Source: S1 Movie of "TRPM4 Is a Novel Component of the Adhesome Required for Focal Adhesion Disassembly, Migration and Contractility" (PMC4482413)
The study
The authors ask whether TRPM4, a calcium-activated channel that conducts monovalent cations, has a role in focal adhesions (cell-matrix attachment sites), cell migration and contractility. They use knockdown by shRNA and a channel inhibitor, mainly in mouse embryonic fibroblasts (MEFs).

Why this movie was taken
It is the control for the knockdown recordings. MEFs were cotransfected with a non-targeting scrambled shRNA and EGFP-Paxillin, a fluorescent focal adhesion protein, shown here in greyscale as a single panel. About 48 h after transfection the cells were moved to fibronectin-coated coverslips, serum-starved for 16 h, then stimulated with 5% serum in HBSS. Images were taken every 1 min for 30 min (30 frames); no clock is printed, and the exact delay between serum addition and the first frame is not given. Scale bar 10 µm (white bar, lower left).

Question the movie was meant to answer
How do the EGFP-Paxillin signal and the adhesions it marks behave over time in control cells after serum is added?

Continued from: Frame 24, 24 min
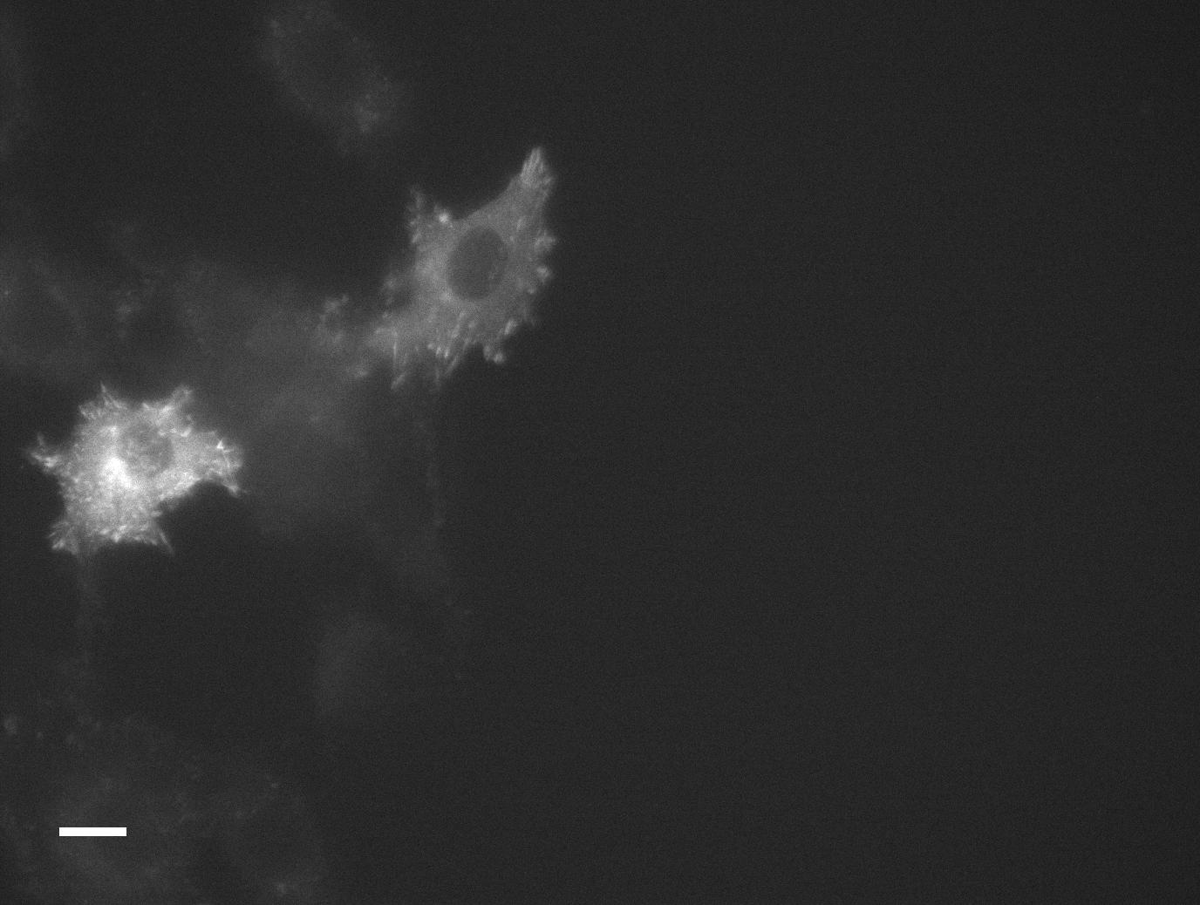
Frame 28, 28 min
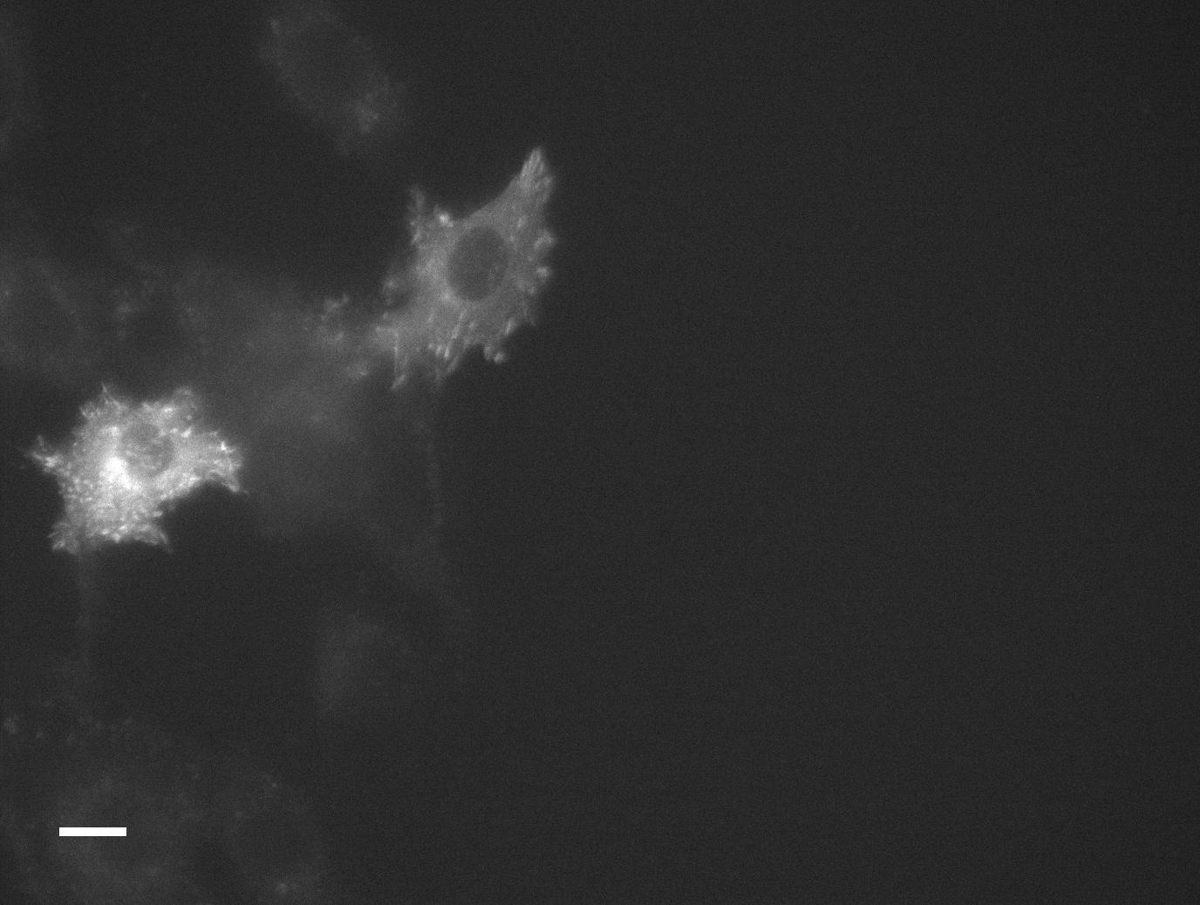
The brighter cell fills in one margin while it draws back another. The spike at its lower corner does not keep growing: it shortens by about half a micrometre and broadens at its base. Actin assembly at the tip has probably slowed, letting membrane tension or contraction draw it back, so the extension noted at 24 min was a brief probe rather than the start of migration. The shoulder between its upper lobe and the lobe facing its neighbour, which had retreated earlier, now advances by about 0.7 µm as a faint sheet spreads between them from about 26 min.

Paxillin resolves into more small spots beneath the cell body, and those under the nucleus become clearer from about 25 min. They are probably small ventral adhesions, becoming visible as the cell flattens or newly assembling; the dimmer cell's streaks stay equally sharp, which argues against a field-wide focus shift but not against bleaching of the soluble pool.

In the dimmer cell the tip cluster and main lower row persist in place over this interval. The outermost corner streak is now hard to separate from its surroundings, while the side lobe's streak extends outward. Adhesion loss and gain thus occur along the same margin, and neither cell migrates.

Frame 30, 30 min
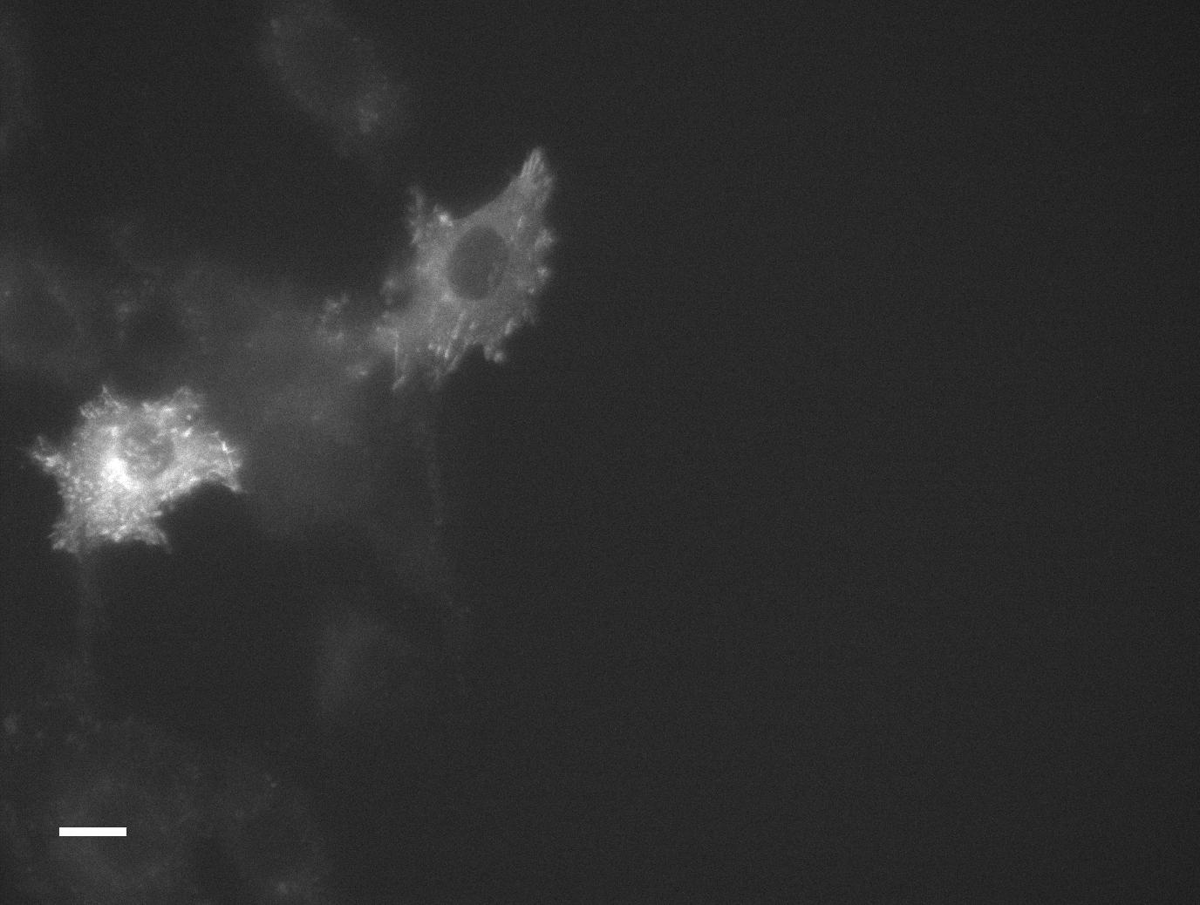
The control cells end the recording still anchored, with no new protrusion, retraction or adhesion loss that I can separate from frame-to-frame variation. The brighter cell's lower spike does not regrow, the sheet between its upper lobes stays, and its ventral paxillin spots persist, so they have lasted several minutes and are probably real small adhesions.

In the dimmer cell, the lower row, side-lobe streak and tip cluster keep their positions and sharpness to 30 minutes.

Over the half hour, serum-treated control cells reshaped their edges by a micrometre or two and resolved more paxillin into discrete sites. Most anchors lasted, but not all stayed fixed: one lower streak of the dimmer cell had shifted inward by about 1.4 µm, mostly before 16 min, and its outermost neighbour faded. Both nuclei widened by about 14% in outline area, consistent with flattening, and their centres shifted by about 1 µm or less, so neither cell migrated. Any comparison with TRPM4 knockdown needs more cells and measured adhesion lifetimes, since two cells and an unknown delay after serum make a narrow baseline.

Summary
In fibroblasts, integrins grip fibronectin while paxillin and its partners couple them to contractile actomyosin. EGFP-Paxillin reports both the adhesions and the soluble pool. At 0 min two compact cells hold mainly marginal adhesions beneath a strong diffuse signal. In the dimmer cell a thick side lobe flattens, losing about 40% of its signal, mostly between 7 and 20 min, and its paxillin streak emerges and extends outward by nearly 2 µm. From 7 to 16 min a corner adhesion doubles in contrast and a row at the lower edge strengthens, while one of its streaks shifts inward by about 1.4 µm over the movie. The outermost streak beside it fades from about 20 min. The tip cluster and most other adhesions last throughout.

The brighter cell protrudes small lobes from about 13 min while the shoulder between two of them draws back about 2 µm until about 18 min, then partly refills from 26 min. A corner spike lengthens by 24 min and shortens by 28 min. Spots and streaks emerge across its underside and persist to 30 min, and its area rises by about a tenth after 11 min. Both nuclei widen in outline, which fits flattening, and neither cell migrates. Serum-driven Rac and Rho activity could explain local spreading with adhesion strengthening, but neither was measured.

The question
The movie answers this partly. In these control cells after serum, paxillin shifts from a mostly diffuse appearance to more numerous, distinct adhesions, while most established marginal adhesions persist. The 0, 11, 16, 24 and 30 min frames show this best: adhesions strengthen along the dimmer cell's lower edge and flattened side, and spots multiply under the brighter cell. Persistence is not immobility, since one streak slides inward and at least one peripheral streak largely fades, but visible gain outweighs visible loss. Thinning, bleaching of soluble reporter, focus and a changing display scale (background brightens) could exaggerate the gain; the growth of individual adhesions against steady surrounding cytoplasm argues that part of it is real. Turnover rates, the serum dependence of the change and any role for TRPM4 remain unanswered, with two cells and no pre-serum frames.

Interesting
1. The dimmer cell spreads on one side while opposite anchors hold. The side lobe's fading and the appearance of its streak run together from the first minutes, so the movie cannot say whether spreading creates adhesion sites or simply unmasks existing ones. I am fairly sure of the coincidence, not of the cause. TIRF with a membrane marker and F-actin, with and without Rac inhibition, would test it.

2. Within one group of the dimmer cell's adhesions, one streak slides inward and gains paxillin, and its outer neighbour fades. Local tension against a slipping grip could do this; elsewhere a local rise in traction precedes centripetal sliding (PMC11217342). The movements are clear, the cause is not. Traction force microscopy with a myosin inhibitor would test it.

3. The brighter cell gains many ventral spots, whereas the dimmer cell's adhesions stay mostly peripheral, and the brighter cell's concentrated paxillin patch beside its nucleus becomes more compact between 16 and 24 min. Reporter level, spreading stage or tension could explain the spots; the patch could be an organelle-associated pool or simply thick cytoplasm thinning around it. The contrast is fairly clear but rests on two cells. Endogenously tagged paxillin with a soluble fluorophore and Golgi and centrosome markers would separate these.

